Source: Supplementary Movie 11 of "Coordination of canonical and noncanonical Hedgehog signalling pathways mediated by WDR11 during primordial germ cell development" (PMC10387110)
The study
The authors compare normal and Wdr11-deficient mouse primordial germ cells (PGCs, the precursors of eggs and sperm) and the somatic cells around them, using embryo slices, genital ridge cultures and co-cultures on fibroblast feeder layers.

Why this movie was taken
It is one of four co-culture movies (WT or Wdr11 KO feeder, each with solvent DMF or the Hedgehog ligand Shh-N). Here, dissociated genital ridge cells from E10.5 StellaGFP+/+ embryos, with normal Wdr11, lie on mitomycin-C-treated NIH3T3/Cas9 mouse fibroblasts with Wdr11 knocked out, and Shh-N has been added. Green is GFP driven by the Stella promoter, marking PGCs; the grey image looks like transmitted light, though the paper does not say so. Single panel, 59 frames, no printed clock or scale bar. Methods give one frame every 15 min for 10 h, but the figure legend says cells were tracked for 16 h, so total duration is unsure.

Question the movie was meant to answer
How do individual GFP-labelled PGCs behave and move over time on this feeder with Shh-N added?

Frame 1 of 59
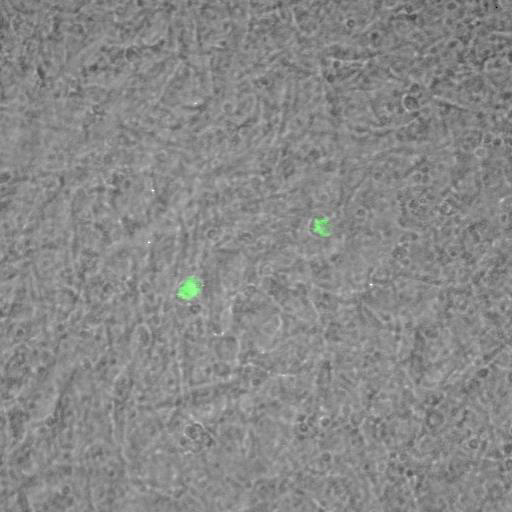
Two germ cells sit well apart on a fibroblast carpet, each positioned to show how it moves when Shh-N is present but the cells beneath it lack WDR11. In the mouse embryo, PGCs at about E10.5 are finishing their journey from the hindgut through the dorsal mesentery into the genital ridges. They crawl by reshaping their actin cortex and gripping neighbouring cells and matrix, with somatic cells supplying survival and guidance cues such as Kit ligand and CXCL12.

Here the fibroblasts stand in for that somatic support; mitomycin C stops them dividing, and they form the crowded, overlapping, fibrous-looking layer filling the field. WDR11 has been linked to Hedgehog signalling and primary cilia. Because the PGCs have normal Wdr11, the co-culture asks whether Shh-N can affect their motility while the feeder is defective. Comparison with the other three movies is needed to separate the ligand's effect from the feeder's.

Both labelled cells have an active Stella promoter, confirming their germline identity. One is bright, compact and slightly elongated; the other has dimmer, patchy GFP and a ragged outline, perhaps from protrusions, poorer health or a different focal depth. Neither shows a clear long protrusion, and one frame cannot reveal whether either is migrating.

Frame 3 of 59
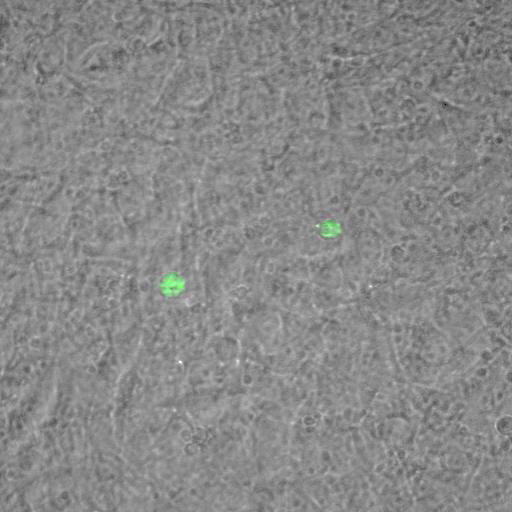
Both germ cells are moving over the feeder, in bouts and out of step with each other. The brighter PGC shifts little at first as it rounds up, then moves about two-thirds of its own diameter away from its neighbour. The dimmer PGC makes a smaller early move in roughly the opposite direction, then nearly stops. Nearby feeder landmarks stay roughly in place, so stage drift cannot explain the separation, though local tugging by fibroblasts could contribute.

Starts and stops probably reflect cycles of cortical contraction and brief adhesion. The rounded bodies and absence of a long protrusion suggest that any protrusions are small or short-lived, since frames about 15 minutes apart would miss them. The dimmer cell now looks compact and oval, weakening my earlier suggestion of poor health. Two cells moving different ways give no sign of a shared directional cue, and their movement cannot yet be credited to Shh-N.

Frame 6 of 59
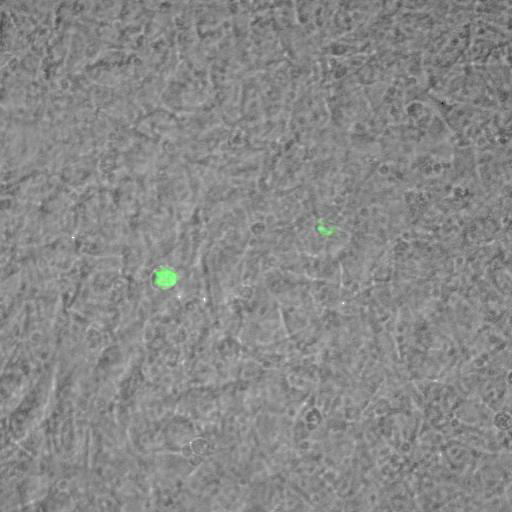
The two germ cells now differ more in their GFP signal than in their movement. The dimmer PGC loses GFP step by step, from a patchy oval to a crescent with a few fragments beside it. It may be dying, leaking GFP or breaking up, which would fit a feeder that supports PGCs poorly, since PGCs depend on survival signals such as Kit ligand. It could equally be slipping under a fibroblast or out of focus. Its neighbour brightens over the same period, so bleaching across the field is unlikely, and the poor-health reading I set aside at frame 3 is open again.

The brighter PGC stays round and shuffles back and forth, ending only about a quarter to a third of its diameter away. Some of that is shared drift. It is probably rounded and weakly attached, remodelling its cortex without lasting traction. The dimmer cell's slight shift may only reflect which part still glows. The fibroblasts keep rearranging beneath both cells.

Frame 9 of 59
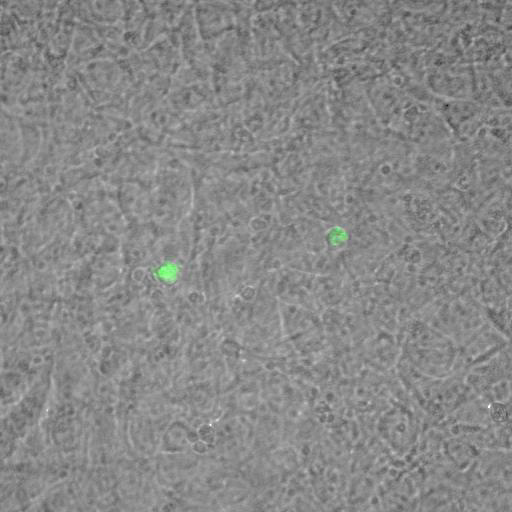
The dimmer PGC is still intact, and its GFP returns over the interval from a crescent to a faint disc, then to a brighter, mottled round body. This reversal argues against my frame 6 suggestion of breakup or leakage: a cell that had lost its contents would not refill so quickly. More likely it dipped out of focus or was partly covered by a fibroblast and has come back into view. It also edges away from its neighbour step by step, by up to half its diameter, although the returning signal exaggerates part of that shift.

The brighter PGC changes shape more than position. It stays round at first, then becomes angular, with small points on its edge, some facing an unlabelled round body beside it. These are probably short protrusions or blebs driven by cortical actomyosin, giving little traction so far, since its net shift is only about a third of its diameter. That body may be a somatic genital ridge cell or a bleb, but contact is not resolved.

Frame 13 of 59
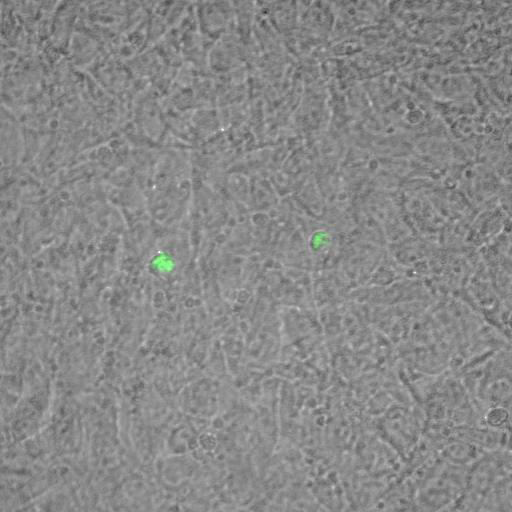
The dimmer PGC now makes the clearest move since frame 3, reversing direction and travelling almost one cell diameter toward its neighbour. Most of the shift comes early and then the cell nearly stops, while nearby feeder landmarks hold roughly still, so it looks like a brief bout of traction, though local fibroblast pulling remains possible. The reversal suggests its earlier retreat was not sustained, directed migration. Its round outline persists around patchy, lopsided GFP, further supporting an intact cell; uneven cytoplasm or focus could explain the patchiness.

The brighter PGC shifts about half a diameter, largely sideways to the line between them. A small, ring-like GFP-positive lobe bulges from the side facing obliquely toward its neighbour, but in the next frame the cell steps away from it and only short ragged edges remain before the body becomes compact again. This is probably a bleb, formed by cortical contraction and then withdrawn without pulling the cell along. Its GFP disc also shrinks, by roughly a fifth in area, as if the body were drawing in, though focus could contribute. The unlabelled round body beside it disappears early, so any contact was not lasting. The narrowing gap alone does not show attraction.

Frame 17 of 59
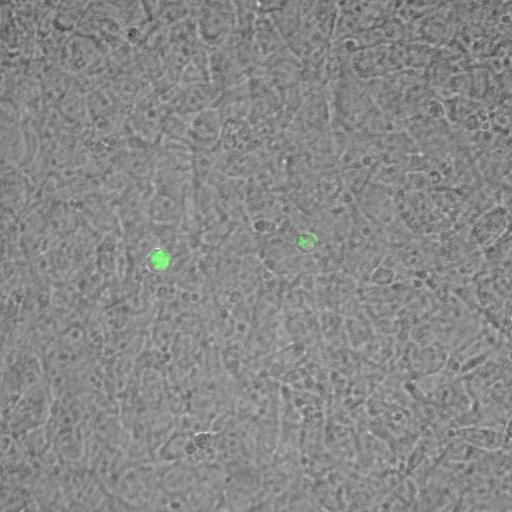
The dimmer PGC resumes its approach toward its neighbour after a pause, so its heading now has more persistence than the brief bout I described at frame 13. It holds still at first, then advances in uneven steps, the last the largest, for about two-thirds of a diameter in total. Nearby feeder landmarks make smaller shifts that do not share one direction, which favours the cell's own traction, though local fibroblast tugging remains possible.

It stays round with no lasting protrusion, so it probably moves by cortical contraction and short-lived adhesions. Its GFP evens out, then turns patchy around a darker centre; this could be a change of focus or cell tilt, and the intact outline argues against death.

The brighter PGC reshapes without travelling far: its notched edge smooths into a compact sphere, and it wavers to a net shift of about a quarter-diameter. With about seven diameters still between them and only one cell clearly approaching, attraction remains unproven.

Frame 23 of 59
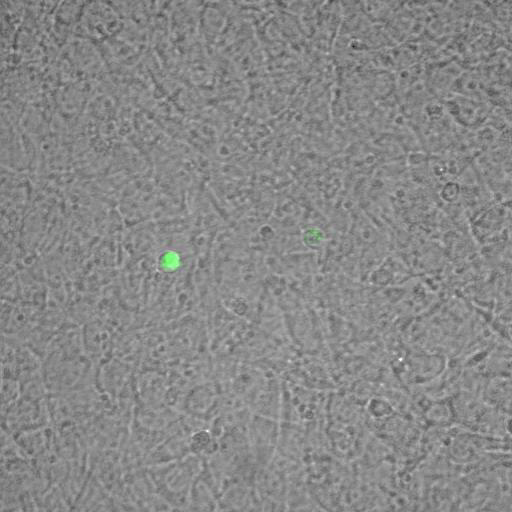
The approaching PGC loses its heading, so the persistence I saw at frame 17 did not last. It slips about a third of a diameter away from its neighbour and slightly sideways by mid-interval, then mostly wavers in place. Its GFP breaks into patches, thins to a band and ends fainter and mottled, but a round outline remains. Focus or fibroblast cover could explain this, though declining health cannot be excluded.

The brighter PGC briefly becomes two-lobed, then returns to a single compact body, so this was cortical reshaping, probably blebbing, and not a completed division. It barely advances until the last step, when it shifts about a third of a diameter toward its neighbour, bringing its net move to roughly half. Nearby unlabelled bodies do not share that jump, arguing against stage drift. Reshaping without travel suggests that contractility alone is not enough and that grip on the feeder limits movement. The gap stays near seven diameters, which gives no support for mutual attraction.

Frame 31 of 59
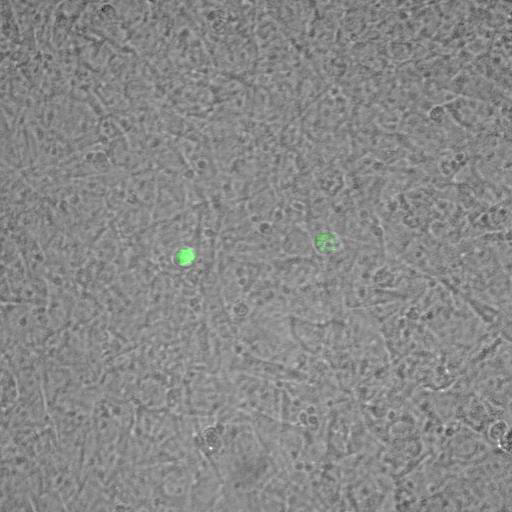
Both germ cells now move in nearly the same direction: the brighter PGC continues toward its neighbour while the dimmer one retreats, so the gap stays near seven diameters. The brighter cell creeps at first, then jumps forward, slips back slightly and jumps again, for a net three-quarters of a diameter. Such jerky progress fits repeated gripping and release on the feeder. The dimmer cell drifts more gradually, by about half to two-thirds of its diameter.

A shared cue could align them, but so could fibroblasts carrying both. An unlabelled body well to one side shifts the same way, while others between and beside the PGCs barely move, which rules out simple stage drift but not local feeder movement. Long straight fibroblast edges also become clearer beneath the cells, showing continued rearrangement.

The dimmer PGC's patchy GFP fluctuates, ending in a broader, mottled disc with a clear outline. That weakens the declining-health possibility raised at frame 23; changing focus or slight flattening is more likely. The brighter cell remains compact, without a lasting protrusion.

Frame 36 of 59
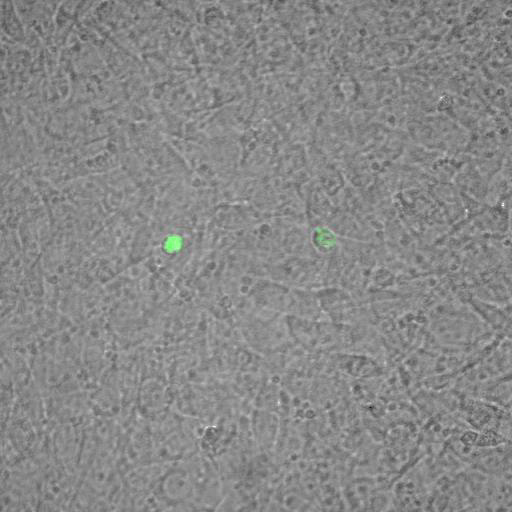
The brighter PGC turns away from its neighbour, ending the shared heading I described at frame 31, so any common cue or feeder flow there did not last. It first slides sideways by about half its diameter, pauses, then retreats by about two-thirds of a diameter in two steady steps. Its net move is nearly one diameter, and the gap widens to almost eight. The unlabelled body between the PGCs hardly moves, so stage drift is excluded and the turn probably reflects the cell's own traction. Fibroblast edges newly visible around it could also have guided or pulled it.

The cell stays compact throughout, with only slight changes to its outline, so contractility and brief adhesions, re-established on a new side, probably drove the turn.

The dimmer PGC merely wavers, as its GFP shifts between patches, a crescent and a mottled disc inside an intact outline. Such reversible flicker fits changes of focus or tilt better than decline. The cells again move independently, giving no evidence of attraction or a sustained response to Shh-N.

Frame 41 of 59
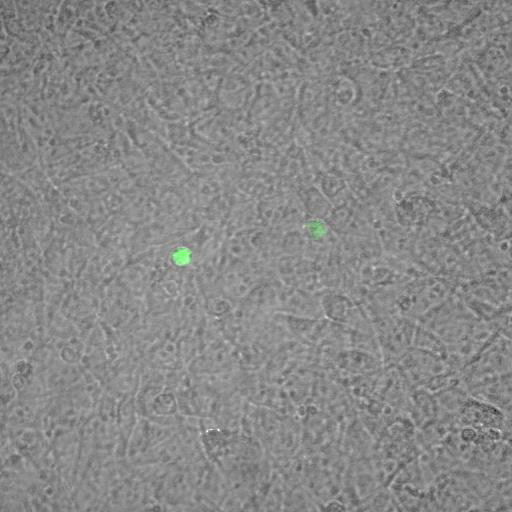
The two germ cells move in nearly opposite directions, so neither stage drift nor one uniform feeder current can explain both. The brighter PGC reverses its last retreat: it advances in two short bouts with a pause between, ending about three-quarters of a diameter away. The dimmer PGC holds still at first, then slides about two-thirds of a diameter and slows.

Each cell's path is more sideways than direct. The gap narrows to about seven diameters, but the two cells look more likely to pass than to meet, which still gives no support for attraction. The unlabelled body between them also shifts while other feeder landmarks barely move, so local fibroblast pulling may contribute to either cell's motion.

The brighter cell stays compact, which fits short grip-and-release cycles. The dimmer cell's GFP goes from patches to a small smear, then to a faint, more even disc with a tiny point on its leading side. That point could be a brief protrusion, but it has been seen only once.

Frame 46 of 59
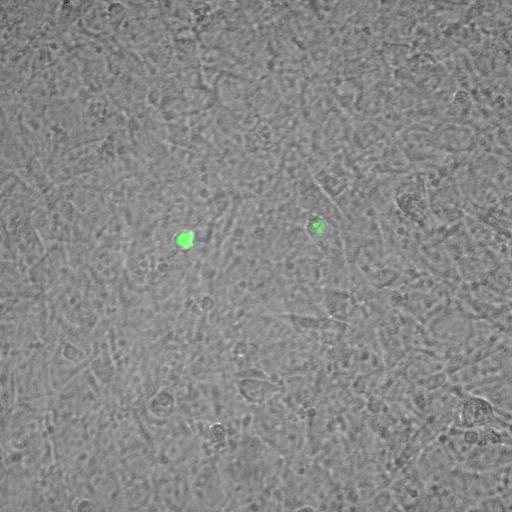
The brighter PGC reverses its sideways course while the dimmer one stays nearly in place. It first edges a little further along its previous path, then turns and runs back about one diameter, mostly in two steps, before slowing, so it retraces the sideways part of its last advance. A spindle-shaped fibroblast nearby hardly moves and an unlabelled round body creeps in a different direction, so stage drift does not explain the run. It probably reflects a brief spell of grip and cortical contraction re-formed on the opposite side, though local feeder pulling remains possible. The cell briefly rounds up, then becomes angular, without a long protrusion.

The dimmer PGC's GFP breaks into patches and then gathers off-centre inside a persistent round outline, again fitting tilt or focus better than breakup. The small point I noted at frame 41 does not develop into a lasting protrusion.

A tapered fibroblast contour emerges well away from both PGCs, from feeder remodelling or a focus change. The gap stays near seven diameters, and turning back so soon gives no support for attraction or a lasting heading.

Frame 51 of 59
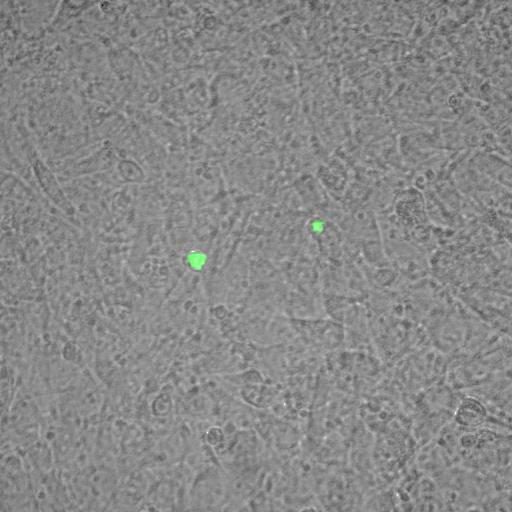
The brighter PGC doubles back again: it creeps at first, nearly stalls, then covers most of a diameter in the last step, undoing its previous sideways run. Its net move is a little over one diameter. The cell is roundish while it stalls, but after the jump its narrower end points along the route. That fits a short leading lobe or bleb gaining grip, although the shape is seen only at the end. Such shuttling, with each run reversing the last, suggests that the front is rebuilt on a new side each time.

Most feeder landmarks barely move, which excludes stage drift. One unlabelled body ahead creeps in a similar direction, but it makes no matching jump, so local pulling probably explains only part of the run.

The dimmer PGC hardly travels, but its appearance changes. Its patchy GFP gathers into a compact, even spot, narrower than before and about half again as bright per area, and it stays that way from frame 48. Total GFP does not fall and the neighbour does not brighten with it, so the cell is not leaking or being rescaled. The outline remains visible close around the spot. Rounding up or cell shrinkage would do this, and so would sharper focus; which it is cannot be told. The gap narrows only slightly, so the cells again move independently.

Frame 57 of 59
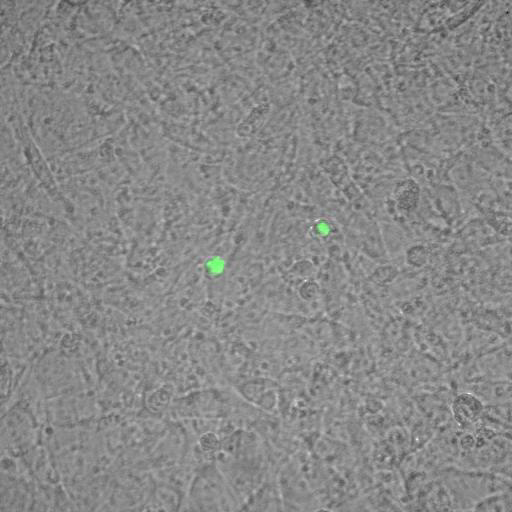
The brighter PGC now turns toward its neighbour and travels about one diameter in uneven steps: two larger ones early, a slower stretch with a slight slip back, then another larger one. Its narrowed end from frame 51 disappears as the cell rounds up, so that lobe did not become a stable leading front. Small points later appear on its trailing side, perhaps adhesions being peeled off as the rear retracts. Nearby fibroblast edges barely shift, favouring the cell's own traction, though local pulling remains possible.

The dimmer PGC drifts only about a third of the brighter cell's diameter, partly away from it. Its GFP stays gathered in the compact, even, bright spot that formed earlier and does not return to the broad mottled disc, so this is no longer one of its quick flickers. A speckled outline surrounds the spot late on, so the cell is intact. Lasting rounding or contraction of the body is now more likely than a passing focus change, but death cannot be judged without a viability marker.

The gap narrows by about a tenth, but with one cell advancing and such frequent earlier turns, this is still weak evidence for attraction.

Two unlabelled round bodies appear abruptly close to the dimmer PGC, within one frame. They may be somatic cells entering focus, or a cell rounding and blebbing; without GFP, nothing marks them as PGCs.

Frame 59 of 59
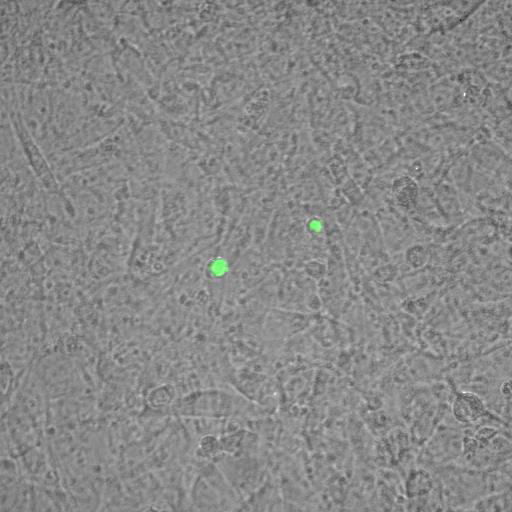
Both germ cells finish the movie intact, with the Stella promoter reporter still visible and no contact between them. The dimmer PGC holds still, then slips about half its own diameter toward its neighbour in the last step, its GFP still compact and even. The brighter one edges forward by about a fifth of a diameter and stops, leaving the gap about a quarter shorter than at the start. The feeder around the dimmer cell hardly moves during its step, so drift does not explain it. The brighter cell's trailing points smooth away as it rounds up, consistent with the rear retraction suggested at frame 57.

Beside the dimmer PGC, the lower of the two unlabelled bodies shrinks and slides toward a junction of thin fibroblast processes that was already there. A somatic cell or fibroblast may be respreading along them, though refocusing could contribute.

Overall, the PGCs can move on this Wdr11-deficient feeder with Shh-N, but in short, reversible bouts without lasting polarity. The brighter cell's path adds up to more than ten diameters for a net move of about two. The late approach is too brief to show attraction, and only the companion movies, with more cells, can separate the ligand's effect from the feeder's.

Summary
Primordial germ cells (PGCs) generally crawl by contracting their cortex while briefly gripping surrounding cells and matrix. Here, two Stella-GFP PGCs moved in short, reversible bouts on Wdr11-deficient fibroblasts with Shh-N; cortex and grip are inferred. Times assume 15 min per frame, about 14.5 h in all. That fits a 16 h recording better than a 10 h one, and the 15 min, 16 h schedule was used in an earlier PGC motility assay on fibroblast feeders (PMC7181751), but it is not certain here.

In the first 2 h (frames 1–9) they separated. From about 2 to 4 h (frames 9–17) the dimmer PGC approached its neighbour, then lost that heading. The brighter one advanced by about 7.5 h (frame 31), turned back by 8.75 h (frame 36), then shuttled sideways, each run reversing the last (frames 36–41, 43–46, 46–51). It finally travelled toward its neighbour (frames 51–59).

The brighter PGC ended about two diameters from its start, after a winding path of more than ten. The dimmer one ended less than half a diameter from its start. Their gap shrank by about a quarter, without contact. Both kept GFP and compact bodies, without lasting protrusions, while the fibroblasts kept rearranging.

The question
The movie answers the question partly. Both PGCs remain visible to the end, moving in pauses, short runs and reversals. Frames 9–17, 31–36, 41–51 and 51–57 show this best. The brighter cell travels further; the dimmer one wanders and nearly returns to its start (frames 1 and 59). The feeder around them moves much less, which argues against stage drift, though fibroblasts may carry them locally. Neither shows sustained direction, and the late approach is too brief to prove attraction. In earlier work Shh-N raised the random motility of cultured PGCs, and Hedgehog activation in embryo slices sped migration without changing its directionality (PMC7181751); wandering without a heading is compatible with that but does not test it. Each companion movie in this set of four shows one labelled PGC. The one on the Wdr11 KO feeder with solvent took smaller steps than these two, but on the normal feeder the solvent PGC took larger steps than the Shh-N one, so one or two cells per condition settle nothing. No scale bar and uncertain timing prevent reliable speeds.

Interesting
1. The dimmer PGC's GFP repeatedly fragments and recovers until about frame 47, then gathers into a compact, even, brighter spot that lasts from frame 48 to 59. Focus, tilt or fibroblast cover probably explains the flicker; the late change may be rounding, contraction or stress. The brighter PGC's GFP disc also shrinks by about a third in area, mostly by frame 22, and the PGC on the normal feeder with Shh-N shrinks similarly, so this need not depend on feeder WDR11. Confidence is high in the changes, low in their cause. Confocal z-stacks with membrane and viability dyes would test this.

2. The brighter PGC alternates stalls with runs while staying rounded, and its sideways runs reverse one another (frames 36–51). Brief lobes appear (frames 10, 51) and vanish, and the cell steps away from the first. Bleb-driven movement limited by weak grip, with the front rebuilt on a new side each time, could explain this. Confidence is moderate in the pattern, low in the mechanism. Imaging F-actin every few seconds, with myosin inhibition or altered adhesion, would test it.

3. Unlabelled cells reshape close to the dimmer PGC: two round bodies appear at frame 56, and by frame 59 the lower one has shrunk toward a junction of thin processes that was already present. Somatic or feeder cells may be respreading and tugging on PGCs, or coming into focus. Confidence is moderate in remodelling, low in identity or influence. Differently labelled feeder and somatic cells, tracked with traction beads, would test it.

